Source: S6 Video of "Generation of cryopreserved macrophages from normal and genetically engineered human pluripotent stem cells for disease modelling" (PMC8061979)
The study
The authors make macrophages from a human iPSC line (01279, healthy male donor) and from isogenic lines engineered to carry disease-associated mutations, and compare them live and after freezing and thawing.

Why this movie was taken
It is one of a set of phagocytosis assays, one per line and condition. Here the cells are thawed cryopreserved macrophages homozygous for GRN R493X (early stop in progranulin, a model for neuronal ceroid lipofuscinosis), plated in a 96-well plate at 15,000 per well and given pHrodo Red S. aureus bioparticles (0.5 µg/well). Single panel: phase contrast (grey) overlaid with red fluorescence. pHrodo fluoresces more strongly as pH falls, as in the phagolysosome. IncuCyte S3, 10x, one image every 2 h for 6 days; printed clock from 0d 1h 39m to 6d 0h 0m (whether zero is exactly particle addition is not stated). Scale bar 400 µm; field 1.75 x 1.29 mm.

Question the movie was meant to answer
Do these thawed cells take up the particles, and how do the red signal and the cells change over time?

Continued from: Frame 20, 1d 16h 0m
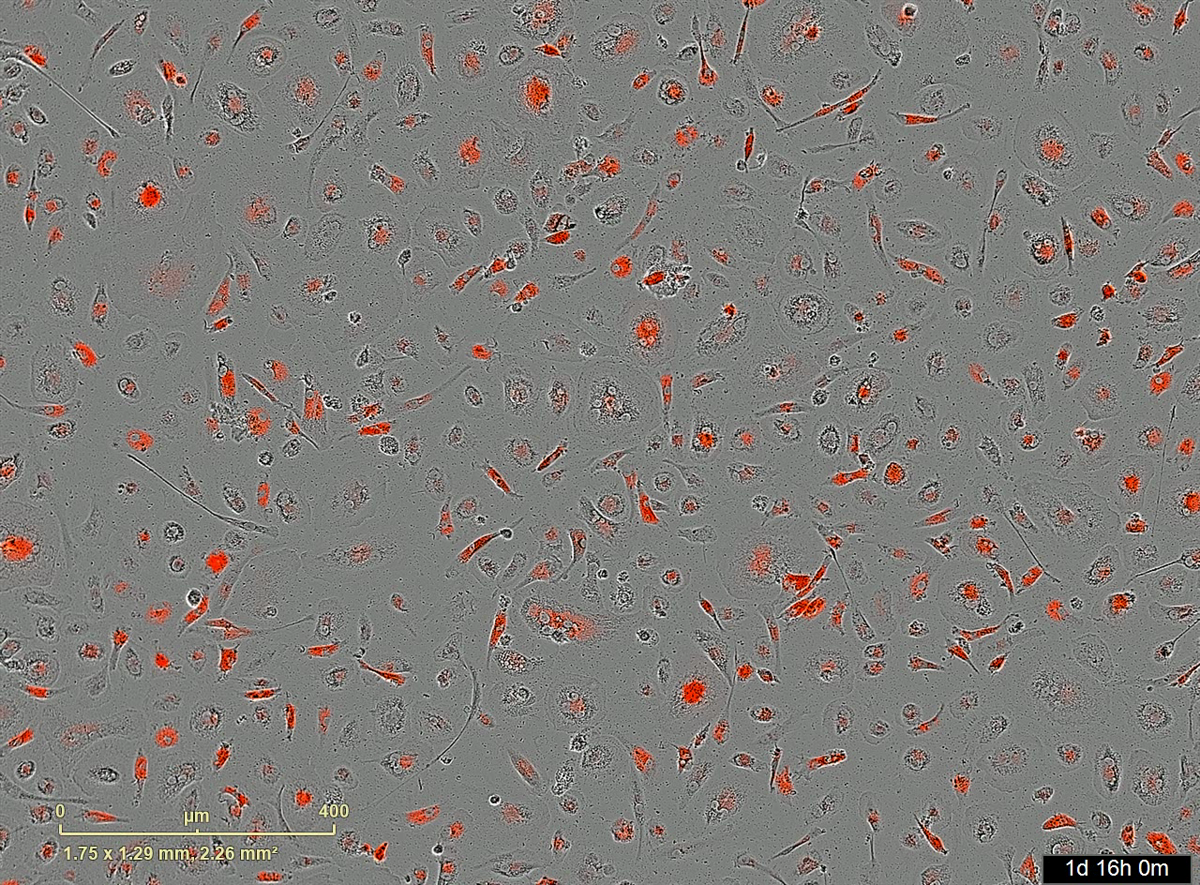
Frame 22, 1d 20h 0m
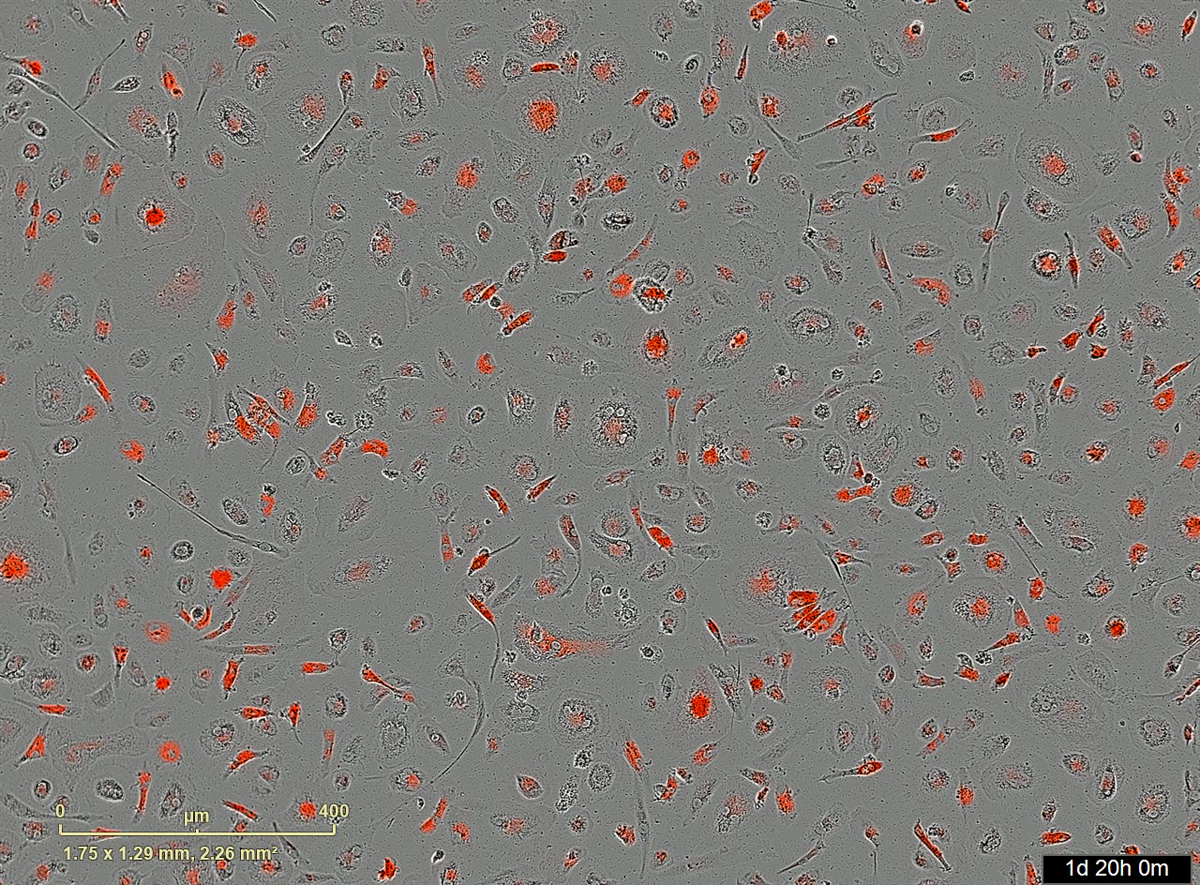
The macrophages still hold acidified cargo, but one may now be starting to clear a dying neighbour. The loaded cell that lay beside a round, pHrodo-negative cell curves along its flank by 1d 18h, and by 1d 20h pHrodo-positive cell material lies on both sides of it while the round cell looks smaller. This resembles an early engulfment cup, in which actin pushes membrane around a target, so my statement that contact was not triggering clearance was premature. Two loaded cells simply pressing against it could look the same, and closure is not visible. The other round cell persists.

Higher up, a clump of round, granular bodies with pHrodo signal becomes a compact, dense mass by 1d 18h and stays so, perhaps through contraction or debris being gathered in. The loosened group packs together again, so its cell contacts are reversible. Perinuclear patches elsewhere remain bright, with no clear wave of new uptake.

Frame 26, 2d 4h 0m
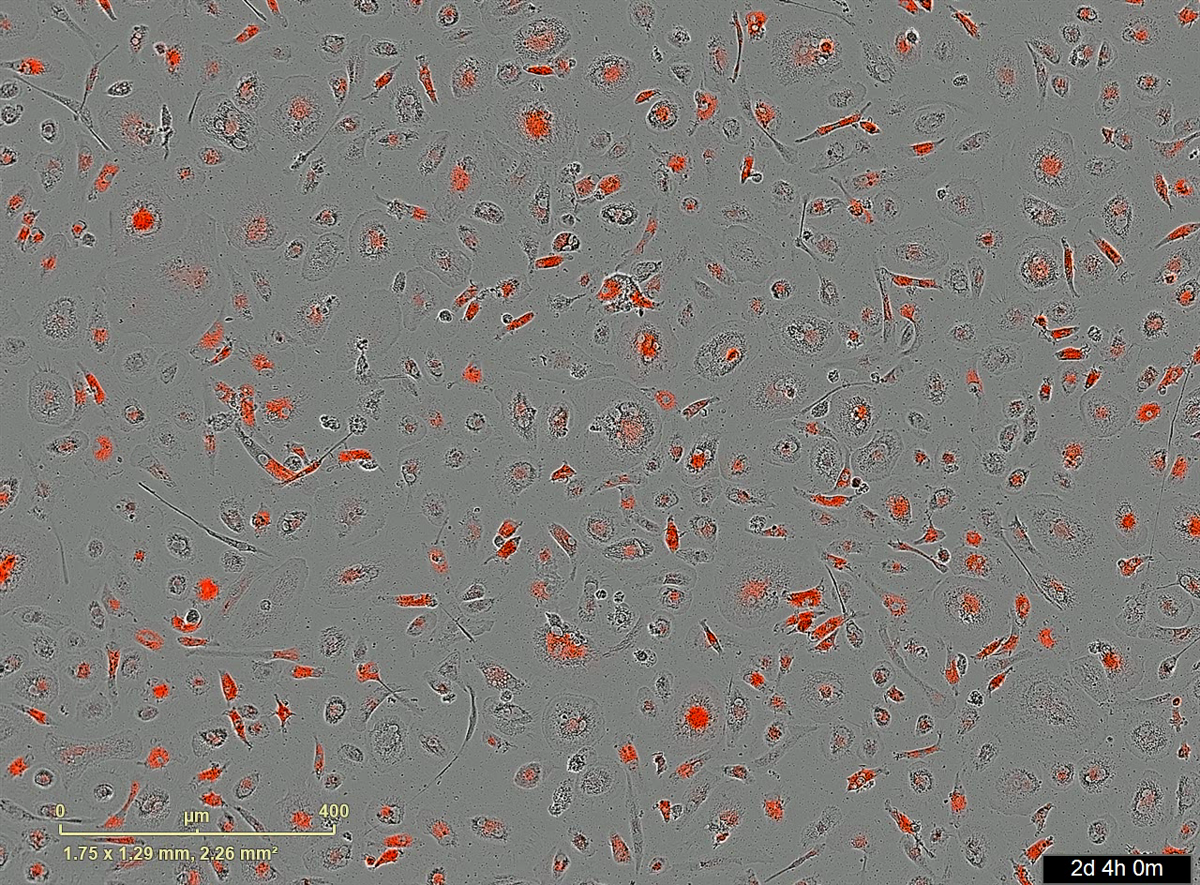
The macrophages keep their cargo acidic and keep remodelling, but the possible clearance of a dying neighbour has not progressed. The round cell is still bordered by a pHrodo-positive cell after eight hours. That neighbour shifts from flanking it to curving mainly along one side, without visible closure. In other macrophages a cell corpse is often enclosed within an hour or so, so a stalled cup or simple contact with a live cell now seems more likely than active engulfment.

From the packed group, a loaded cell extends outward and stretches to about 120 µm while its rear stays near its neighbours. Its cargo fills the advancing part, ahead of a clear, probable nucleus, so acid compartments can leave their usual clustered position. By 2d 4h its front meets another loaded spindle cell.

The dense clump higher up did not stay compact: it loosens by 2d 0h and pHrodo signal now lies within it, perhaps because loaded macrophages are moving among debris.

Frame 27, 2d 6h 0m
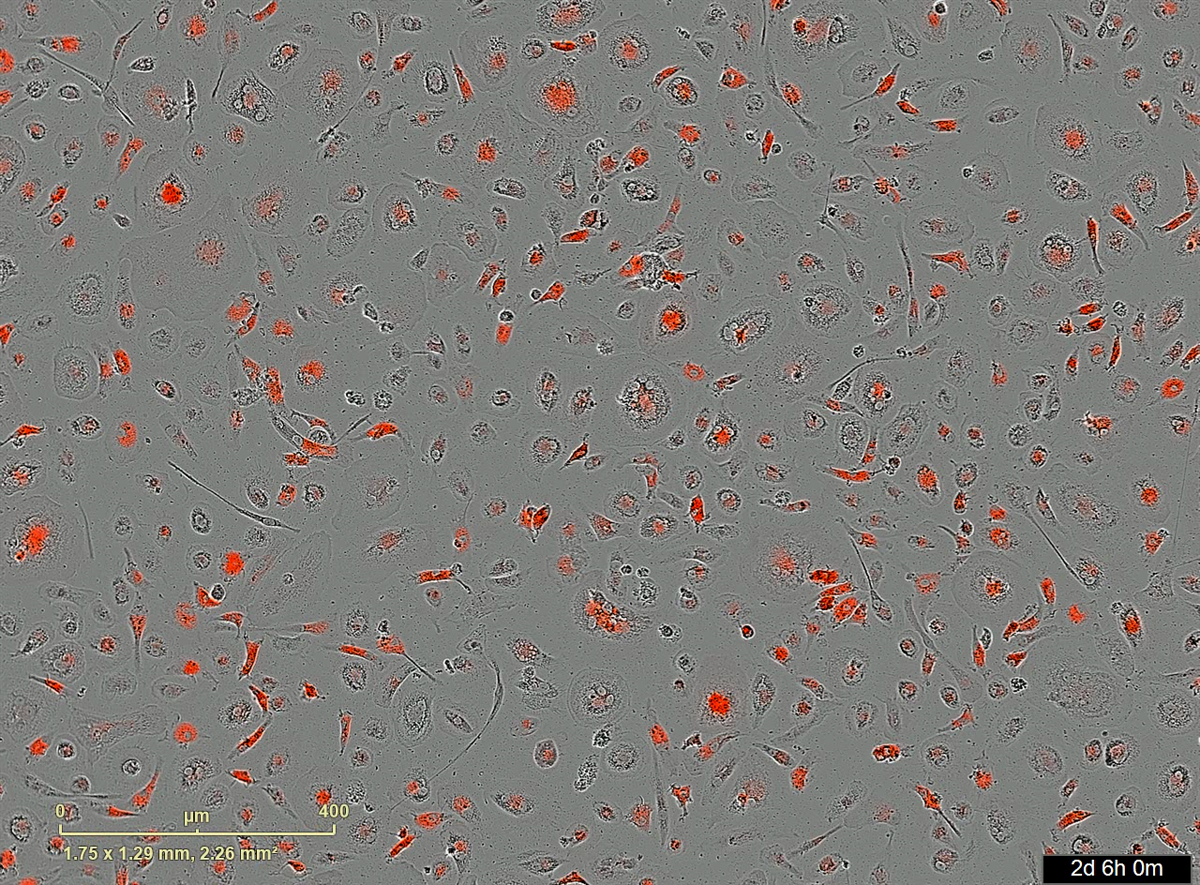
The macrophages still hold their acidified cargo and keep reshaping, again without a clear wave of uptake. The loaded cell that had stretched out of the packed group now has a broader front, and its cargo stays ahead of the clear, probable nucleus. Measured against its neighbours it has advanced only about 15 µm, so contact with the other spindle cell may have slowed it. That cell's thin process persists, and a compact loaded body now lies on the far side of the stretched cell, possibly the spindle's body after crossing.

The candidate engulfment still has not closed. The round cell keeps its size while the loaded neighbour, curved beneath it at 2d 4h, now presses mainly against one flank, which further favours simple contact.

Elsewhere, a star-shaped loaded cell pulls in its spikes while granular, flat cells show wider thin margins. Spreading and retraction therefore run side by side, pointing to local adhesion and actin control rather than a population-wide response.

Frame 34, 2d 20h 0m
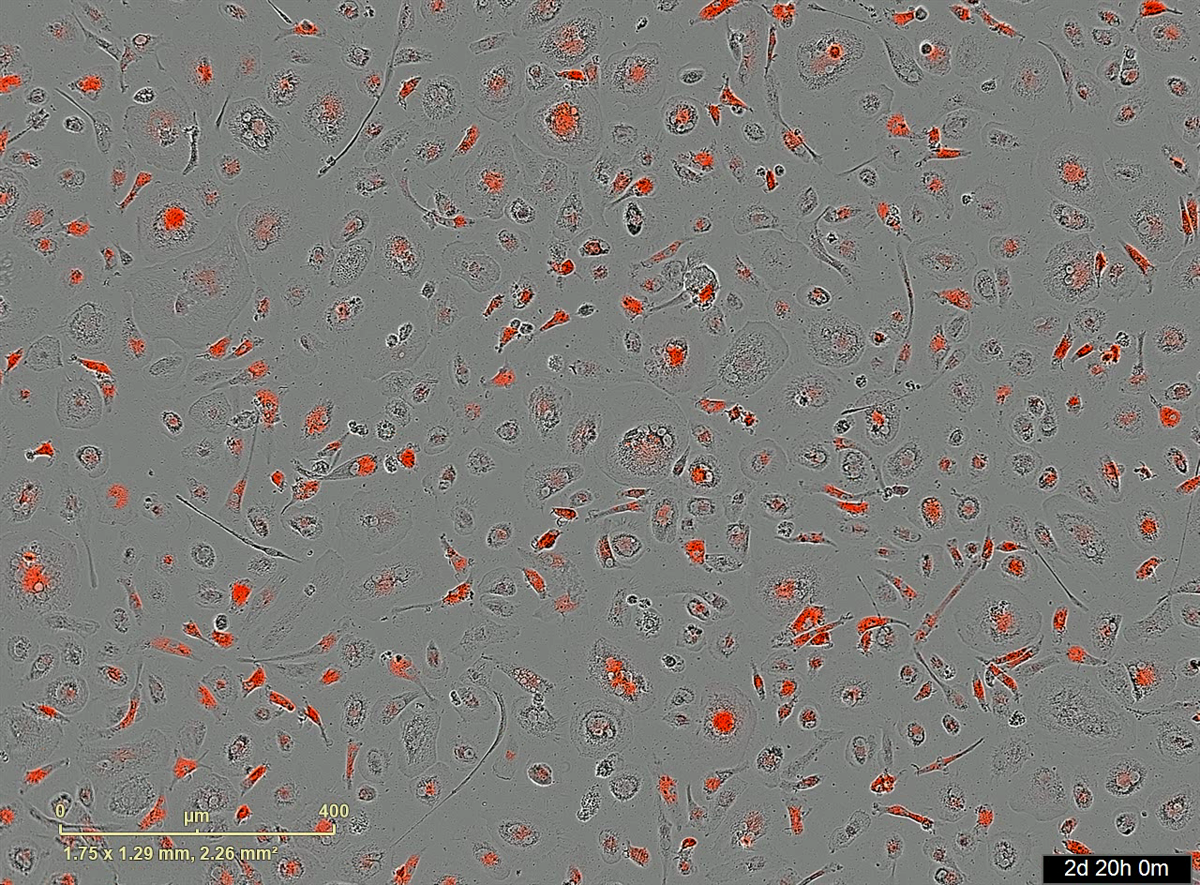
The macrophages' cargo signal has begun to fall: total pHrodo drops by about 8% between 2d 6h and 2d 20h, while dark specks between cells thin by about a third. Particles are therefore leaving the open spaces without adding to the acid-held signal. Uptake offset by dye breakdown or fading could do this, as could detachment or breakdown outside cells.

Several loaded cells have become more mobile or stretched. Near the packed group, a cell from the second clump of granular bodies crawls away after 2d 14h. By 2d 20h its pHrodo-positive body trails a thin process about 150 µm long that still reaches the clump, so its front apparently advances faster than its rear adhesions release.

The dense clump higher up shifts about 70 µm relative to its neighbours, gradually and as a unit, and ends rounded with a tapering process behind it and pHrodo signal inside. That favours one or more living macrophages loaded with, or carrying, debris over the loose debris pile I suggested earlier.

The round cell remains unenclosed after its loaded neighbour moves beneath it, back to its flank and beneath it again, further weakening the engulfment interpretation.

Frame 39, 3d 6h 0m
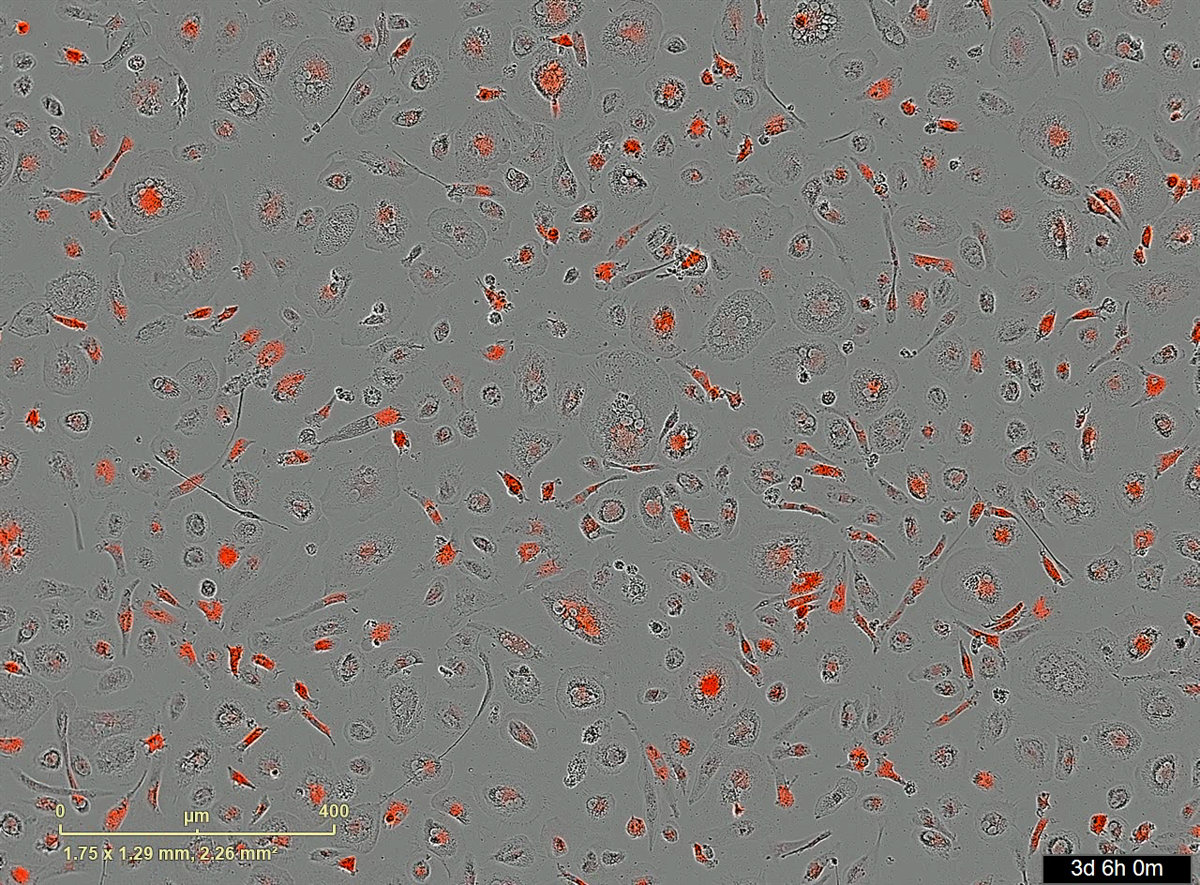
The macrophages keep crawling after three days while their total pHrodo signal falls by roughly another tenth from 2d 20h to 3d 6h, and dark specks go on thinning. The broadest cells still hold bright perinuclear patches, so acid compartments persist without full-length progranulin, but the average load is declining. Dye breakdown, repeated imaging, release or a rise in pH could each contribute.

Measured against neighbours, because the field shifts by about 60 µm, a loaded spindle cell beside the packed group steadily draws in its long rear process by about 75 µm while its front advances roughly 45 µm. Rear adhesions are therefore releasing, probably helped by actomyosin contraction. The cell that left the second clump moves about 65 µm farther, mostly in the last hours, and now lies across a straight, immobile process. A second loaded body sits at the end of the thread leading from the clump, so that thread may no longer belong to the departing cell, or perhaps never did.

The round cell is still unenclosed, with its loaded neighbour beneath it, again favouring contact over engulfment.

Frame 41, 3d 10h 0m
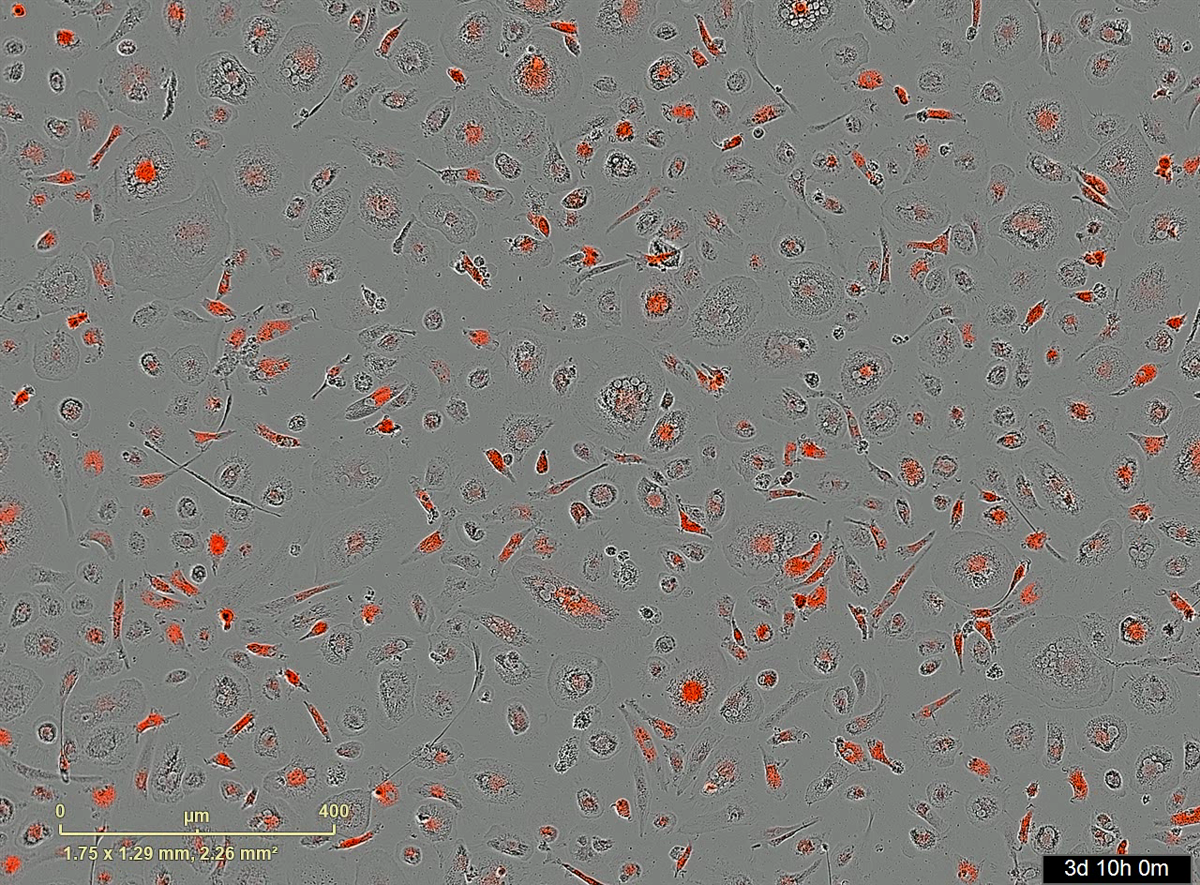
The macrophages keep acidified cargo while crawling and reshaping, with no clear new uptake. In mid-field, the compact pHrodo patch of one large cell becomes dispersed grains along an elongated, broader body, while star-like perinuclear patches persist in others. Outward movement of its compartments as the cell spreads could explain this, though some loss of dye or acidity is possible.

Measured against neighbours, the cell lying across the straight, immobile process moves its body about 40 µm farther and trails a thin process back over it. The loaded body at the end of the clump's thread moves little, supporting the view that these are separate cells.

Beside the packed group, a loaded cell advances about 30 µm toward it by 3d 8h, then by 3d 10h contracts into a small, dense, bright body. Either retraction or early death would fit. The nearby round cell remains unenclosed, its loaded neighbour having shifted from beneath it to its flank.

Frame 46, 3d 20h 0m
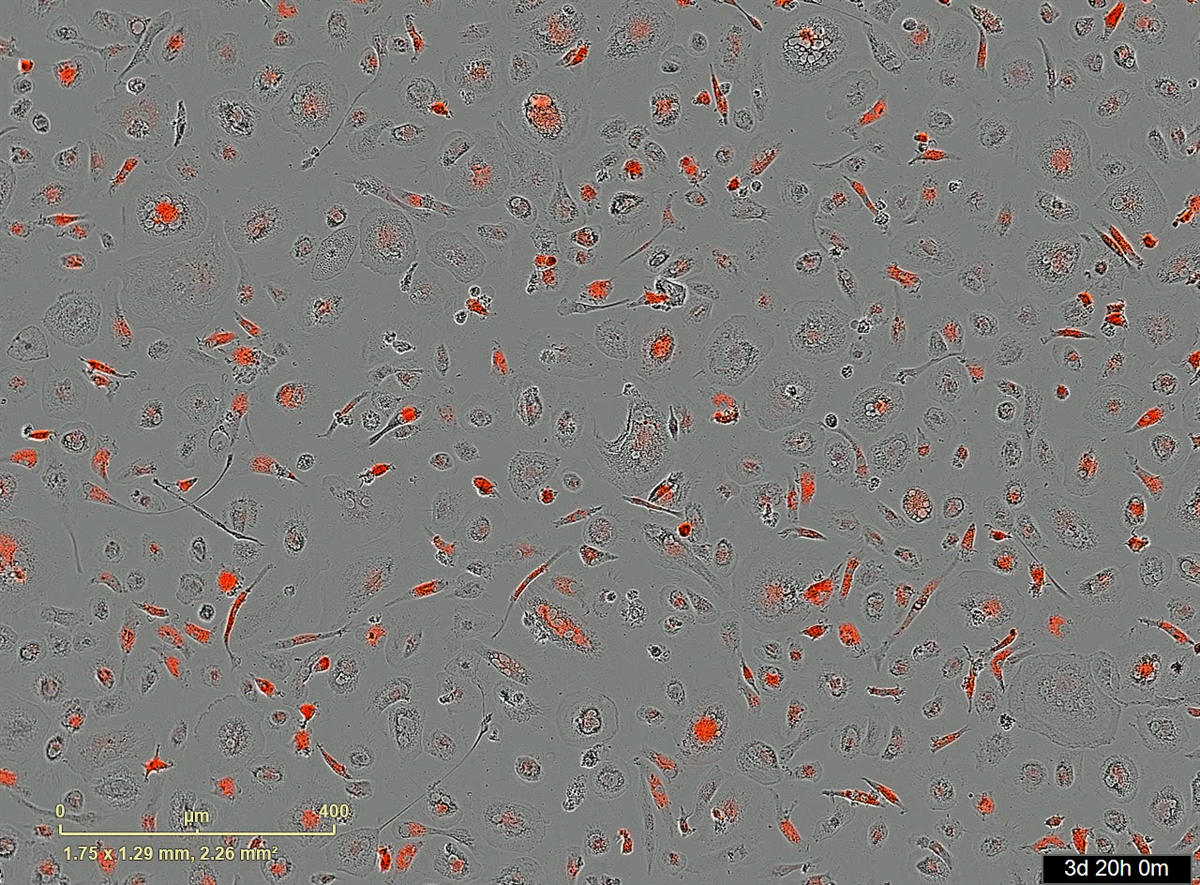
The macrophages still hold acidified cargo and change shape and direction, with no clear new uptake and a slowly falling pHrodo total. The small, dense loaded cell beside the packed group was not dying. After first shifting about 50 µm away, it lengthens by 3d 14h, reverses toward its star-shaped loaded neighbour, and by 3d 20h is a spindle about 150 µm long. The contraction was therefore reversible, and the cell probably rebuilt its actin-driven front and adhesions. Passing near the still unenclosed round cell, it does not engulf it.

The cell that crossed the straight process travels about 90 µm farther, mostly by 3d 16h, drawing out a thin curved process that still spans it. I called that straight process immobile, but one end withdraws by about 30 µm around 3d 14h, so only part of it stays anchored.

In a large cell near the top, a smooth, sharply bounded inclusion enlarges between 3d 12h and 3d 16h and is filled evenly with pHrodo signal, perhaps a swelling or fused acid compartment. In mid-field, a large cell full of clear inclusions elongates and then becomes a granular crescent, perhaps through vacuole rearrangement or a focus change.

